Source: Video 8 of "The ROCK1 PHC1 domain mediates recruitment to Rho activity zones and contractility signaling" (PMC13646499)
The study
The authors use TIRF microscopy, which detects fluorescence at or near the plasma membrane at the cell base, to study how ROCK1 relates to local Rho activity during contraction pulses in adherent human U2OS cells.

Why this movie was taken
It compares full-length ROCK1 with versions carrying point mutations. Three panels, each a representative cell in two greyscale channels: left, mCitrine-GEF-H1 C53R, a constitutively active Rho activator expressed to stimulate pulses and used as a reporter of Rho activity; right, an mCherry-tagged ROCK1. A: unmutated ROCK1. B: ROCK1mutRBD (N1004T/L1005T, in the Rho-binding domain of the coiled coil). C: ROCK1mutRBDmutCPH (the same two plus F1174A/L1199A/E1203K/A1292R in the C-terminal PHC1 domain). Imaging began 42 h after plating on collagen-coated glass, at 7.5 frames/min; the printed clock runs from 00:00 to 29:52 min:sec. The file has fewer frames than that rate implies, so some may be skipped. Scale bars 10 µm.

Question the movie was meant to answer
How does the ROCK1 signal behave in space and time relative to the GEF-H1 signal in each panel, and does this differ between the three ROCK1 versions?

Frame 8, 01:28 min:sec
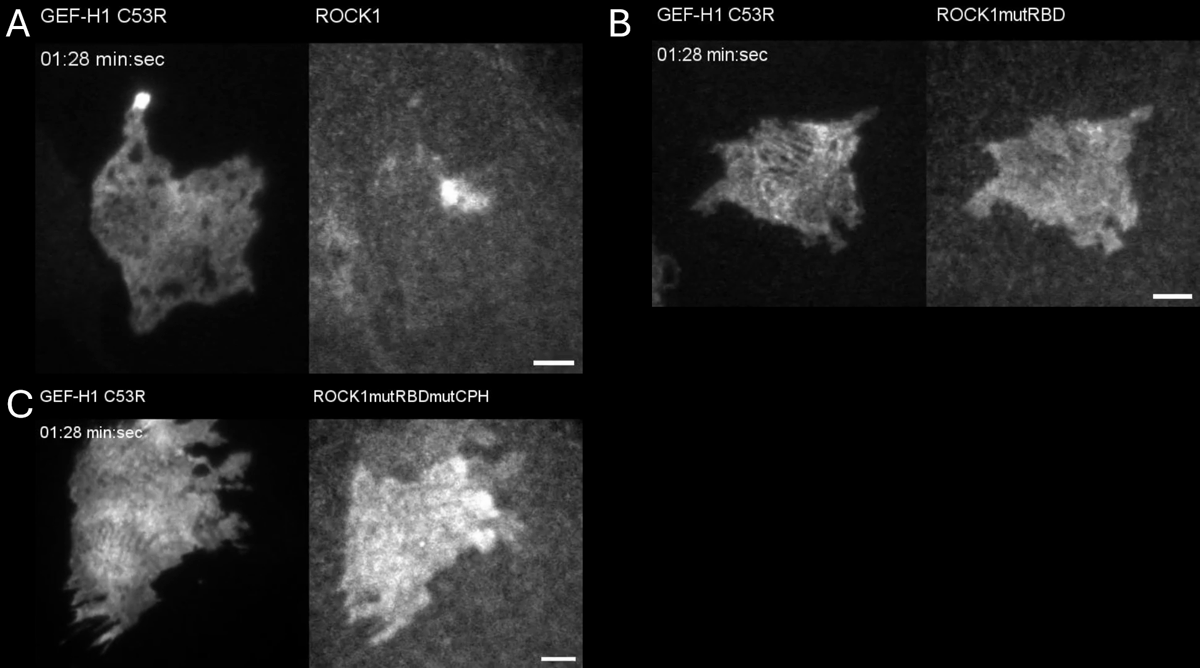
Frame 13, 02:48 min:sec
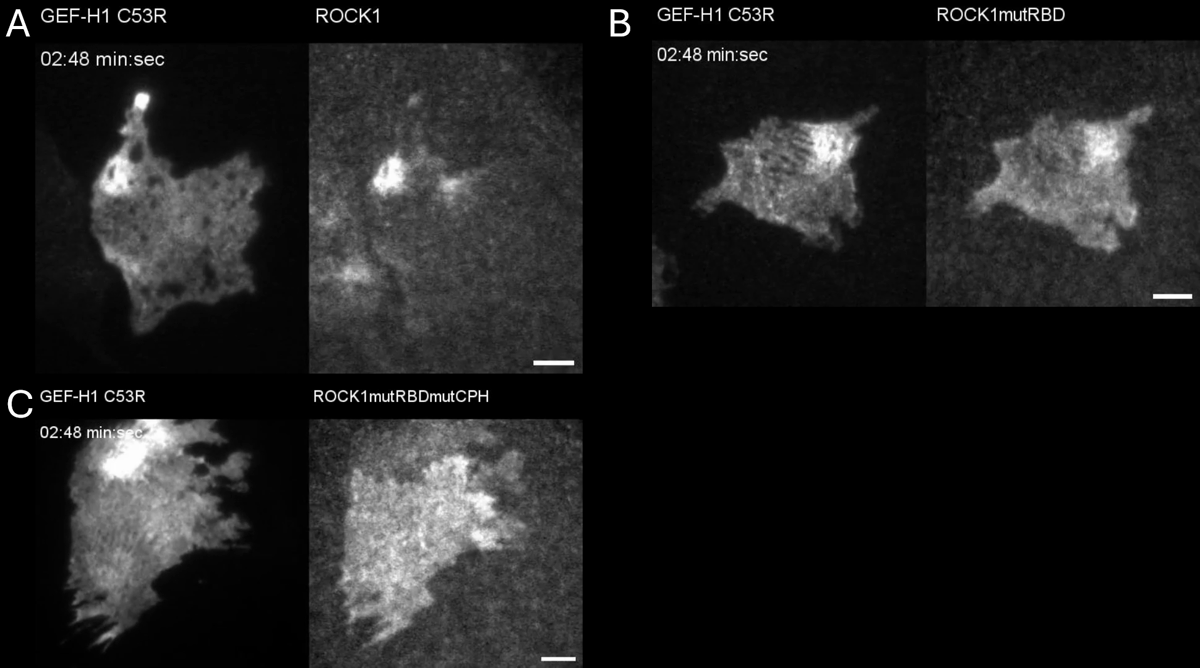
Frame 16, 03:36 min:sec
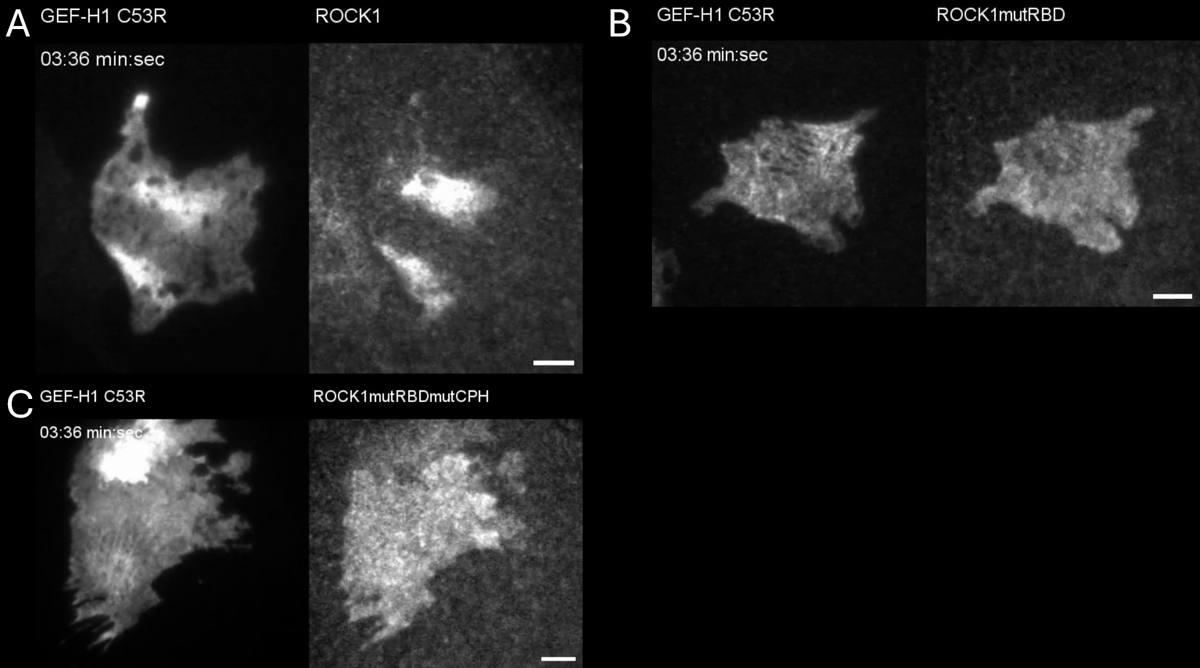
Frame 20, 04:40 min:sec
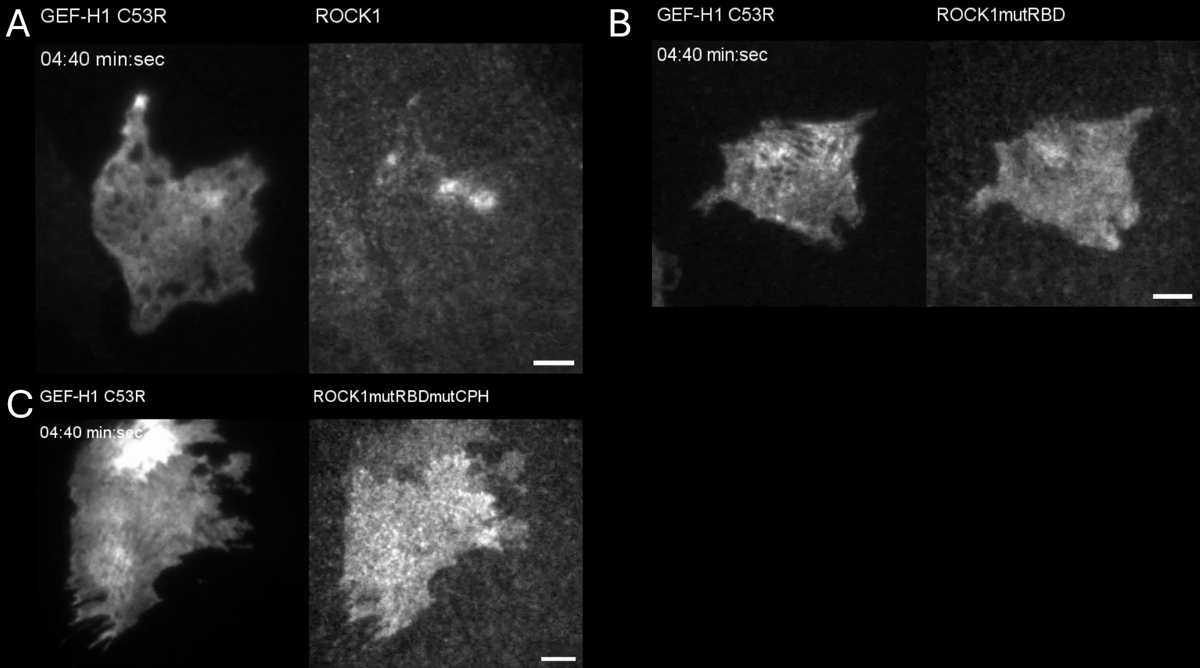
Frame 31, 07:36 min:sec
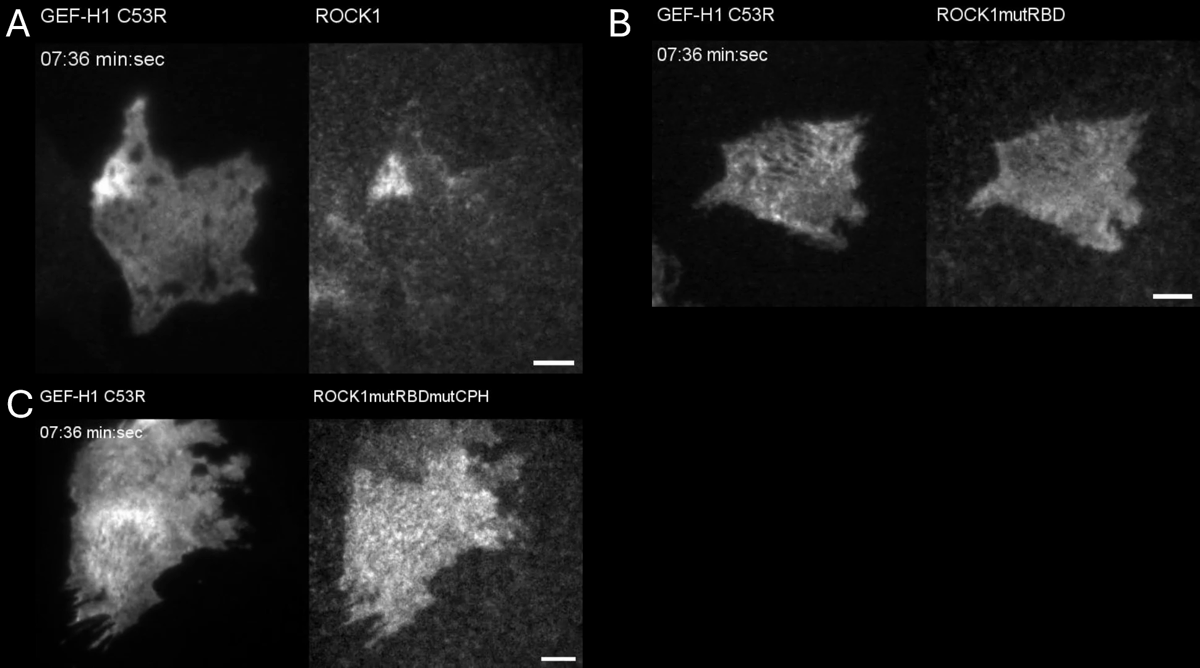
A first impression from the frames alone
Unmutated ROCK1 tends to leave a pulse after GEF-H1, while ROCK1mutRBD tends to leave before it. Seen: in A, ROCK1 stays a bright patch at 01:28 and a small spot at 02:00 when GEF-H1 is near background. Late ROCK1 recurs at 08:40, 11:20 and 20:48. In B the mutant has faded more than GEF-H1 by about 09:44, 11:20 and 20:32-20:48. Exceptions exist in A: at 12:40 GEF-H1 lasts longer, and around 24:56-26:00 the two leave together. Inference: an intact RBD may set how long ROCK1 stays once Rho falls, separately from whether it is recruited. Several contacts per dimer, or RBD capture of the last active Rho, could extend kinase output and so the delayed inhibition. Only one cell per construct is shown, mostly at 16 s steps.

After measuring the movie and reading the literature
ROCK1 with broken Rho-binding site leaves pulses sooner
In the one filmed cell of each kind, normal ROCK1 left the cell base about 7 seconds after GEF-H1 in all 18 measured pulses, while ROCK1 with a broken Rho-binding domain left about 6 seconds before it in 15 of 16; why is untested.

Contraction pulses in these cells are bursts of Rho activity, reported by GEF-H1. Does ROCK1 leave the membrane with the pulse, and does its Rho-binding domain (RBD) matter? The decisive tests are missing: there is one ROCK1mutRBD cell, no Rho sensor alongside ROCK1, and no matching of expression.

The observation stands. Unmutated ROCK1 reached half-decay after GEF-H1 in 18 of 18 pulses (median 7.2 s); ROCK1mutRBD did so before it in 15 of 16 (6.0 s). Varying the decay level and detection threshold keeps both signs. Whole-trace correlation gives smaller values, about +4 and -1.5 s, so the size is uncertain. Display, saturation, registration, sampling and bleaching do not produce it.

Other movies give partial support for the RBD. By cross-correlation 5 of 5 full-length cells with an intact RBD lag, including mutCPH, and 2 of 2 RBD-mutated full-length cells do not, one of them very weakly recruited. By half-decay, one wild-type cell is not significant (21 of 32, p = 0.12).

Several results speak against a simple RBD timer. Dimeric PHC1 without an RBD lags by about 3 s; the isolated RBD does not; monomeric PHC1 does not lag overall but decays slightly late in 10 of 11 pulses. Arrival is delayed as well as departure in three wild-type cells. And the Rho sensor outlasts GEF-H1 by 2 s in 8 of 9 pulses, so some of wild-type ROCK1's late exit may be GEF-H1 leaving before Rho. What mutRBD adds is an exit earlier than GEF-H1.

My preferred explanation is that the RBD, together with the other membrane contacts of the dimer, slows ROCK1 turnover. This is inferred. A delay model fits as well as the low-pass filter. Cell variation or expression level is nearly as likely, since wild-type lags range fourfold and a reviewer raised expression control. Removal of GEF-H1 by ROCK1-driven myosin is a further rival. Longer kinase output or delayed inhibition is untested.

The source paper already reports the wild-type lag, 3.12 s in 69 cells, and proposes cooperative contacts. For the mutants it gives amplitude and standard deviation; I found no timing comparison, but Fig 4 itself could not be opened. In Drosophila, Rok residence is set by its off-rate. What remains new is the contrast in timing between mutRBD and both wild type and mutCPH. The authors' cross-correlation applied to their existing mutRBD cells would settle it.

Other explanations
1. Cell variation or expression level. For: one mutRBD cell; wild-type lags range 4 to 18 s; a reviewer noted expression levels were not controlled. Against: signs separate 5 to 2. 35%, and not excludable here.
2. GEF-H1 is the moving party: myosin driven by functional ROCK1 removes GEF-H1 before Rho-GTP falls. For: the paper says myosin competes with GEF-H1 and wild-type ROCK1 inhibits the dynamics; the Rho sensor outlasts GEF-H1 by 2 s, 8 of 9 pulses. Against: kinase-free RBD-PHC1 also decays late, 16 of 19 pulses, though in one cell with saturation in 11% of pixels. 20-25%, could coexist.
3. Display, saturation, registration, sampling, bleaching. Tested; all keep the signs. Under 5%.
4. mCitrine bleed-through. mCherry control r0 0.05, slope 0.00; mutated RBD fragment slope 0.01. Cannot make B negative. Under 5% for B; the weak V8C signal is less safe.
5. Fixed acquisition order (order not found in Methods passages read). Cannot give opposite signs, but could produce the 1-2 s whole-trace lead in B; it does not readily cover the 6 s per-pulse decay lead.
6. Cooperative read-out narrowing mutRBD. Squared GEF-H1 fits worse (0.83 to 0.80). But narrowing is partly seen: in B the fall is early by 6 s and the rise hardly shifts (-0.9 s), so a sharper threshold is not fully excluded. 10%.

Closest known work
Nearest: PMC13646499 (source, opened): wild-type lag of about 3 s and a proposed multi-contact stabilisation are already there. New: timing of mutRBD against wild type and mutCPH.
PMC7008249 (opened, passages): Drosophila Rok; FRAP k_off sets membrane residence, and RBD deletion abolishes polarisation. Same idea of regulated residence; differs in organism, junctions, and no RBD-mutant decay in Rho pulses.
PMC7710677 (opened, passages): same lab's GEF-H1/Rho/myosin timing; no ROCK lag in passages read.
PMC13737125 (opened, passages): ROCK1 coiled coil forms dimers and tetramers; no cell kinetics.
Abstracts only, not opened: PMC4686654, PMC7699638 (ROCK2 structure and RhoA regulation), PMC4557296 (multivalency and HP1alpha residence).

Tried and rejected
Rejected as cause: saturation, gamma, registration, bleaching, clock and coarse sampling, decay-level and threshold choice, bleed-through for B.
Narrowed or withdrawn: inner-site persistence; departure-only effect (rise shifts in V6A, V2A, V1A); strict RBD need (dPHC1 lags, isolated RBD does not); my own earlier statement that monomeric PHC1 behaves like mutRBD, because it decays late (10 of 11; 12-14 of 15 at the lower threshold).
Mixed results: V1A half-decay 21/32, p = 0.12; V2C 11/13, p = 0.17; V8C at first setting 3/9 positive, p = 0.20, 0/12 to 3/11 positive at other settings. Lag against ROCK1 amplitude between blocks: +0.12 in A, -0.49 in B; against GEF-H1 amplitude +0.48 and -0.52, so lag size depends on where one looks. V1B control gives no usable correlation (r0 0.05). Single PH and C1 fragments have opposite lags (-1.9, +5.6 s) on weak signals.

